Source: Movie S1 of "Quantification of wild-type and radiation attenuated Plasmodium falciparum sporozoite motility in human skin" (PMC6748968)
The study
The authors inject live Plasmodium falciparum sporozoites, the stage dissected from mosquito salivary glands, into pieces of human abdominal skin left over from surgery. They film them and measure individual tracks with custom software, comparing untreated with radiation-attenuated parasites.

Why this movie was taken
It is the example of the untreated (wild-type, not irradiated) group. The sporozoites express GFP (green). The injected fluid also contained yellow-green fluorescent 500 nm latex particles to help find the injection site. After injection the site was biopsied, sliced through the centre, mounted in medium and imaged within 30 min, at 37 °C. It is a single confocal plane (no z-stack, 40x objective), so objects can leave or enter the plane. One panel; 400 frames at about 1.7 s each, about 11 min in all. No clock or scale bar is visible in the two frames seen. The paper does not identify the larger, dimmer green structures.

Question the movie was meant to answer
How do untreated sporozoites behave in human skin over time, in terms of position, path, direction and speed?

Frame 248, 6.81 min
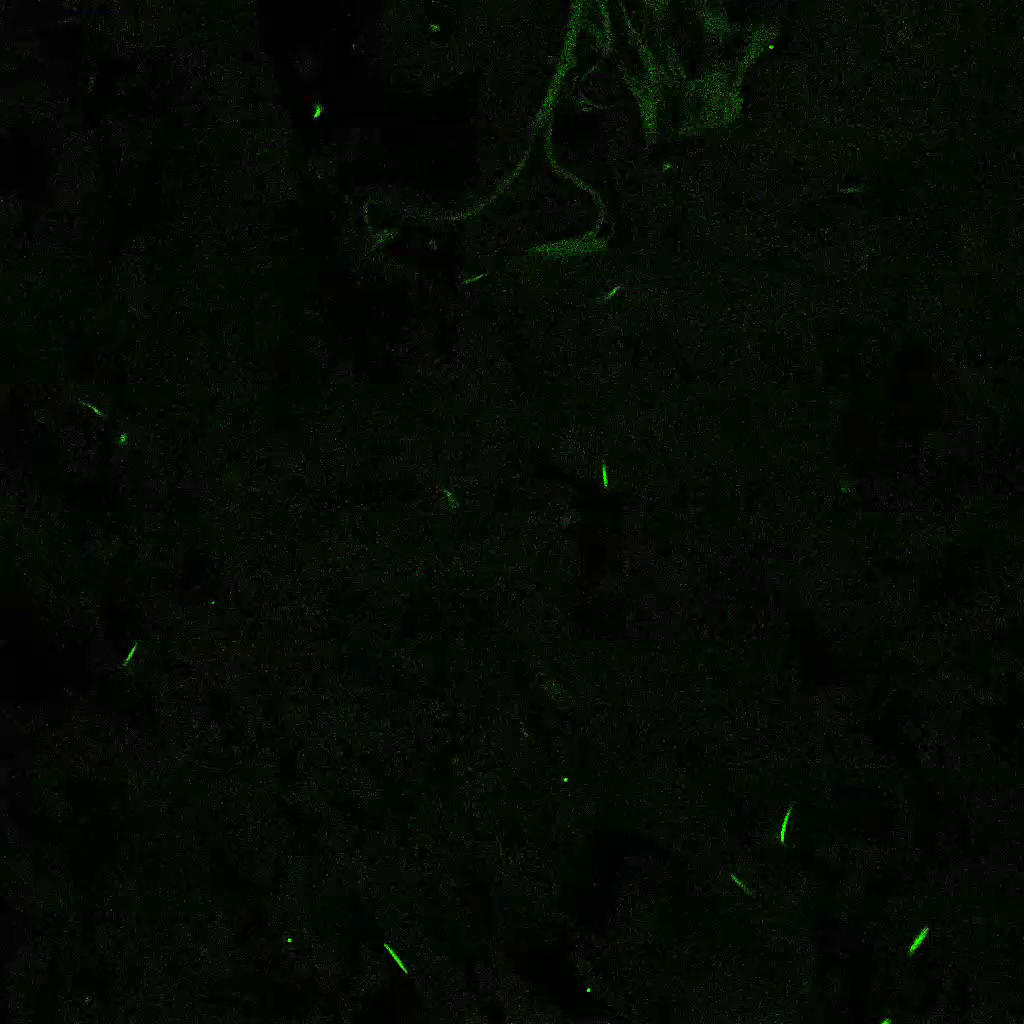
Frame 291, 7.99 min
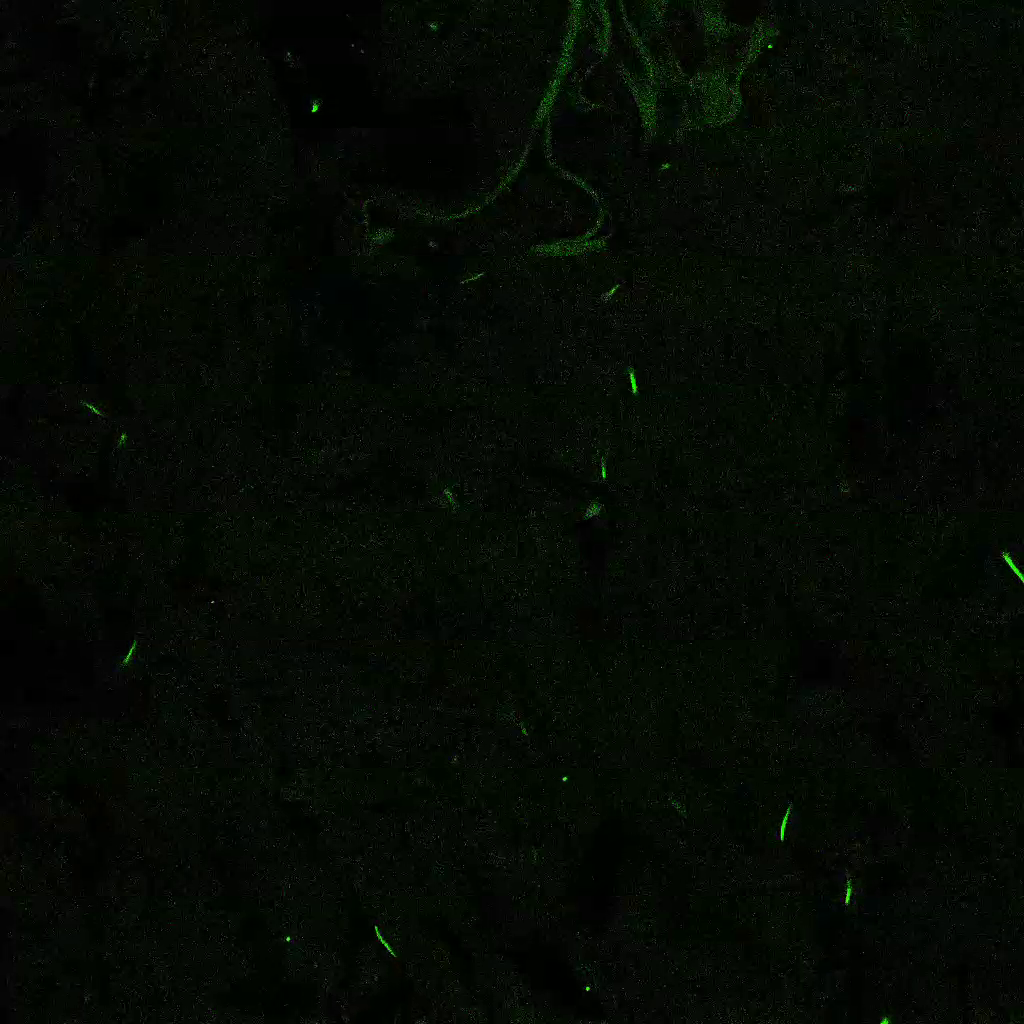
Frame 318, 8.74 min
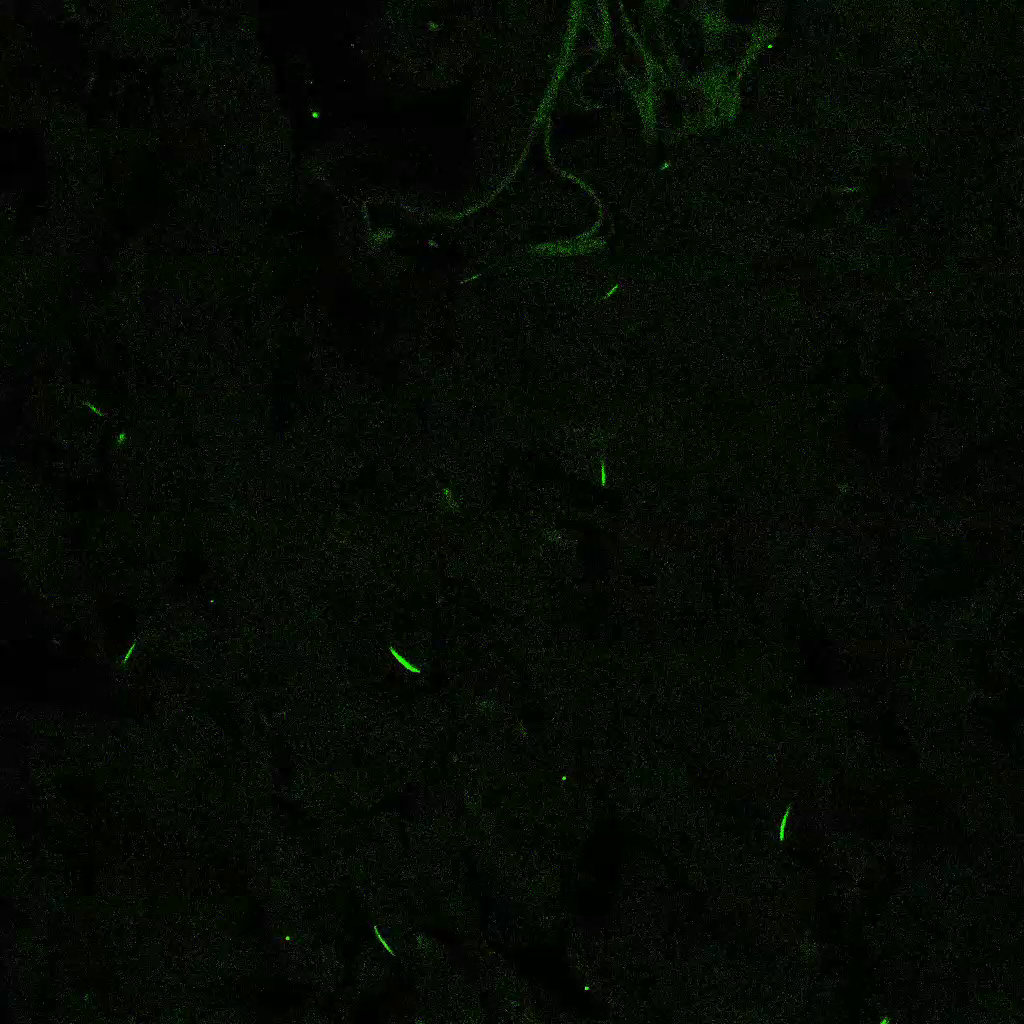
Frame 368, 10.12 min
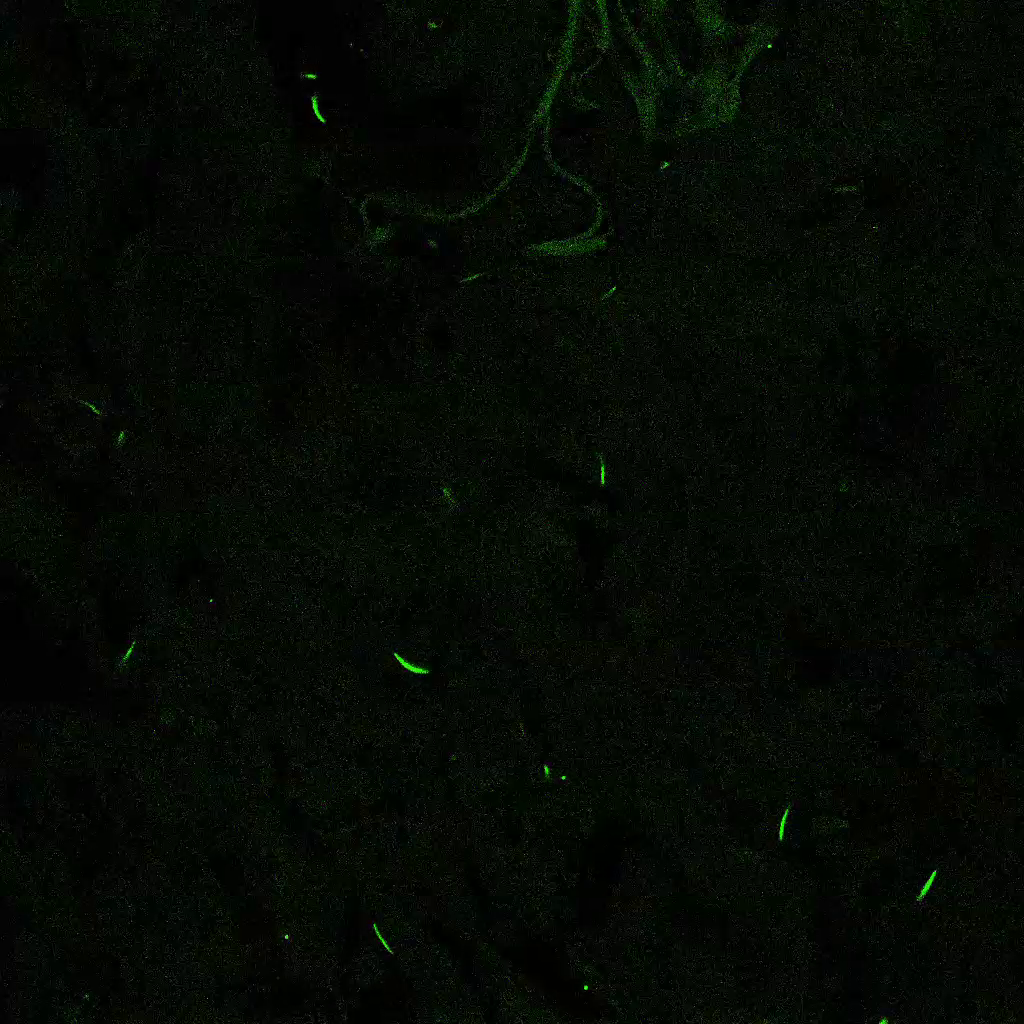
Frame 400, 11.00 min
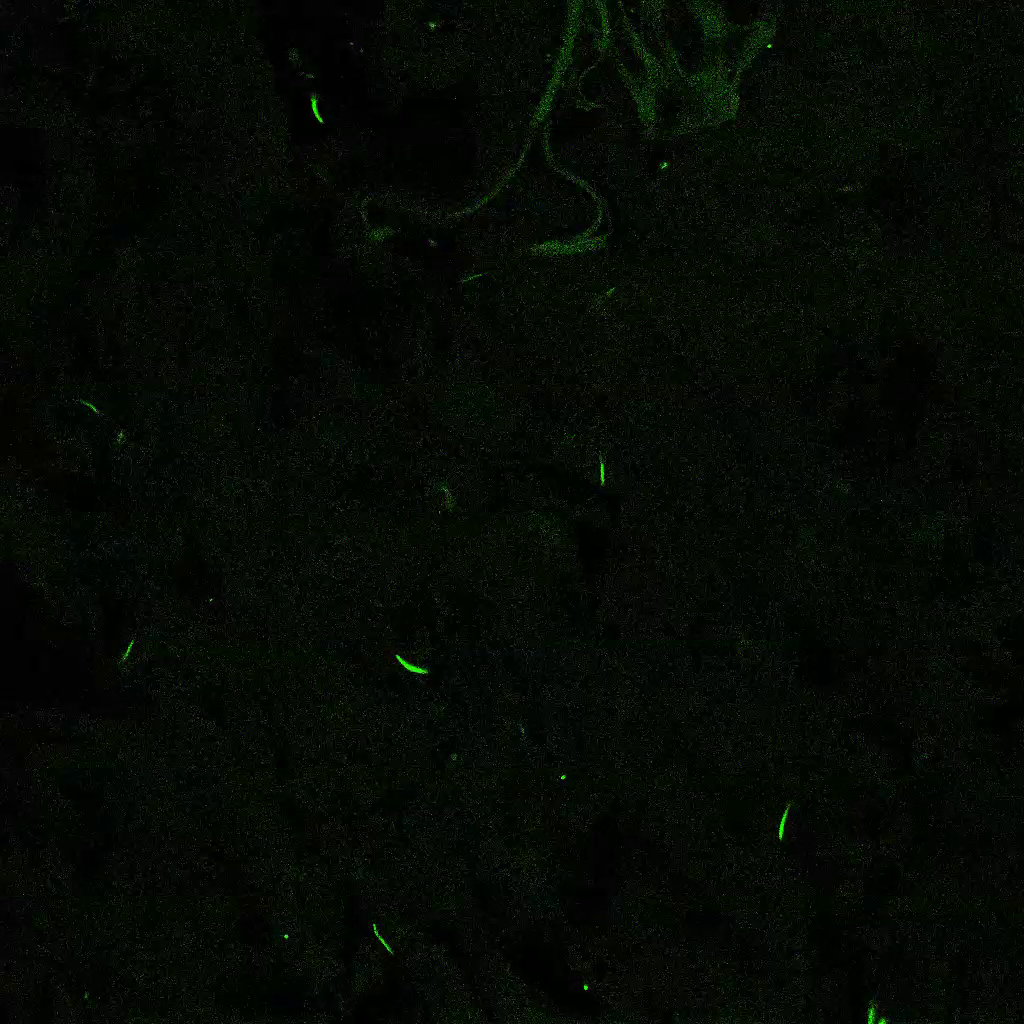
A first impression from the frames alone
A cell counted as immobile disappears and returns to the same place, apparently twice. Seen: this parasite holds its position all film. It is absent at 8.16 min, back by 8.46 min, appears absent again at 9.73 min and is back in place by 10.04 min. Immobile neighbours such as the curved cell stay visible, so a focus shift of the whole field is unlikely. Its outline is also shorter and fatter at 7.86 min than at 7.99 min. Known from other work: sporozoites can move back and forth over one adhesion site (patch gliding). Inference: this cell may be alive and rocking through the optical plane on a fixed anchor, not dead. Alternatively, the smear-like parasite beside it at 8.16 min may push the local matrix, or one end may tilt passively.

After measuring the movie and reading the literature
Still malaria parasite slips away, returns to spot
In human skin, one untreated malaria parasite that sat still for about eight minutes drew back out of view tip-first and returned to the same spot within about 0.3 µm, twice fully and once partly, while five motionless neighbours did not; whether it moved itself or was pushed is not settled.

One of six immobile sporozoites measured in the untreated movie does something the other five do not. It sits at the edge of a dark gap for about eight minutes, then leaves the optical plane and returns, twice (frames 292-297 and 352-361), with a smaller retraction at 306-308. Its brightness falls from about 190 counts to background while the other five parasites and three latex points hold theirs. A detector over 23 static sites flags only this one. Drift, focus, repeated frames and compression do not explain it. The observation stands, with corrected times.

The cause does not stand with the same confidence. No z-stack exists, the cell is not seen while away, and viability is unknown. The first reader asked whether the dips coincide with a passing parasite. They tend to: all three onsets fall while a mobile parasite or blur is within 28 µm. But that is so in 31-58% of frames, and a shift test gives p = 0.06 to 0.25. Three events cannot decide between push, trigger and chance. A neighbour also dims lastingly after a parasite passes it, which favours a push.

The form of the movement favours the cell's own sliding. In both full events the lower tip draws back first while the upper limit of the bright part stays in place; then the whole visible body goes, and the tip comes back along the same line to within 0.3 µm. A tilted rod sliding along its axis through a fixed section would do this, and re-extension at roughly 0.9-1.7 µm/s is in the gliding range. In the first event the cell returned while the blur beside it remained, and closer passages earlier had no effect. I put active sliding at about 45%, a push at about 37%, and tilting at about 12%. The reader's 'fixed anchor' is untested, and the loss of the entire visible segment speaks against simple rocking on one spot.

The paper reports pendulum-like reversal in irradiated parasites (Fig. 6, Movie S3) and says it was not observed in wild type. I opened all six figures and Sup. Fig. 1; none marks a cell that leaves and returns, though yellow wild-type tracks pool sharp turns with reversal. Patch gliding and waving are known on glass. What remains new is one wild-type cell, in one movie, with movement of a known kind in a group said to lack it, if the movement is its own. It was not clearly repeated in either of the two other skin movies.

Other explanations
1. Passive push by another parasite or by the matrix it moves, with elastic return (about 37%). For: 3 of 3 onsets have a mobile object within 28 µm. Before event 1 a parasite at (594-598,416-429) in frames 273-277 was followed by a blur at (593,506) from frame 287, about 9 µm from the target's centre, and retraction began 1-2 frames later (that these are one parasite is inferred). A parasite passed at 89 px (25 µm) in frames 345-353, spanning the second onset. A neighbour at (613,294) dims and stays dim from about frame 366 after a parasite passes at 357-361. Against: the target came back while the blur remained; the weak glow under the lip in event 2 peaks at 358, after the loss at 352; a parasite passing within 44 px (12 µm), tracked over frames 126-195, and another approach at 198-226 caused no loss; of 7 parasite-approach runs within 60 px at (613,294) and the curved edge cell, none gave a loss-and-return (the runs are thresholded detections, not checked by eye).
2. Tilting about the upper end, active (waving) or passive (about 12%): gives tip-first loss, explains the loss of the upper tail less well.
3. Local tissue shift in depth (about 5%): lip and gap steady in event 2 (correlation 0.94-0.95); in event 1 the blur spoils the gap test (0.70-0.90), so it is not excluded there.
4. Whole-field focus, drift or file fault (under 1%): other objects steady, course gradual.
5. A different parasite taking the same place (about 1%).

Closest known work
Nearest: PMC6748968 (source, opened). Same: human skin model, repeated reversal over a short path. Differs: irradiated, overt in-plane. Left as new: one wild-type cell, at rest for about 8 min, leaving the optical plane and re-seating within 0.3 µm.
PMC8557484 (opened, keyword passages): patch gliding (back and forth over one adhesion point) and waving (one end attached); patch gliding typically only in haemolymph sporozoites. Differs: P. berghei, on glass.
PMC10205706 (opened, keyword passages): P. berghei in mouse skin alternates high- and low-motility modes with turning angles near 0 and ±π in the low mode. Differs: no resting cell returning to one seat in the passages read.
PMC8033530 (opened, keyword search only, no match): P. falciparum in mouse skin and human skin xenografts.
PMC9561690, PMC11027264 (opened, keyword passages): classes floating/stationary/moving or moving/stationary; nothing on return to a site.
PMC4594146, PMC12606807 (found, not opened).

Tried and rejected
Duplicate frames (none). Common dimming (absent). Stage drift (shared with latex, about 4 px, removed). Registration of lip and gap: steady in event 2, gap unreliable in event 1. Registration on the weak patch near y 300 fails when a parasite crosses it (0.51) and was not used. Out-of-focus glow of the missing cell: none convincing above it; the glow under the lip could be it or another parasite. Coincidence test: suggestive of a link, not significant; the p value for 60 px at the strict threshold is not meaningful because only 2 of 3 onsets hit. The step at frame 21-22 in the target trace was not counted (possible compression keyframe). Matching Figs 1B and 3A maps to this cell failed.

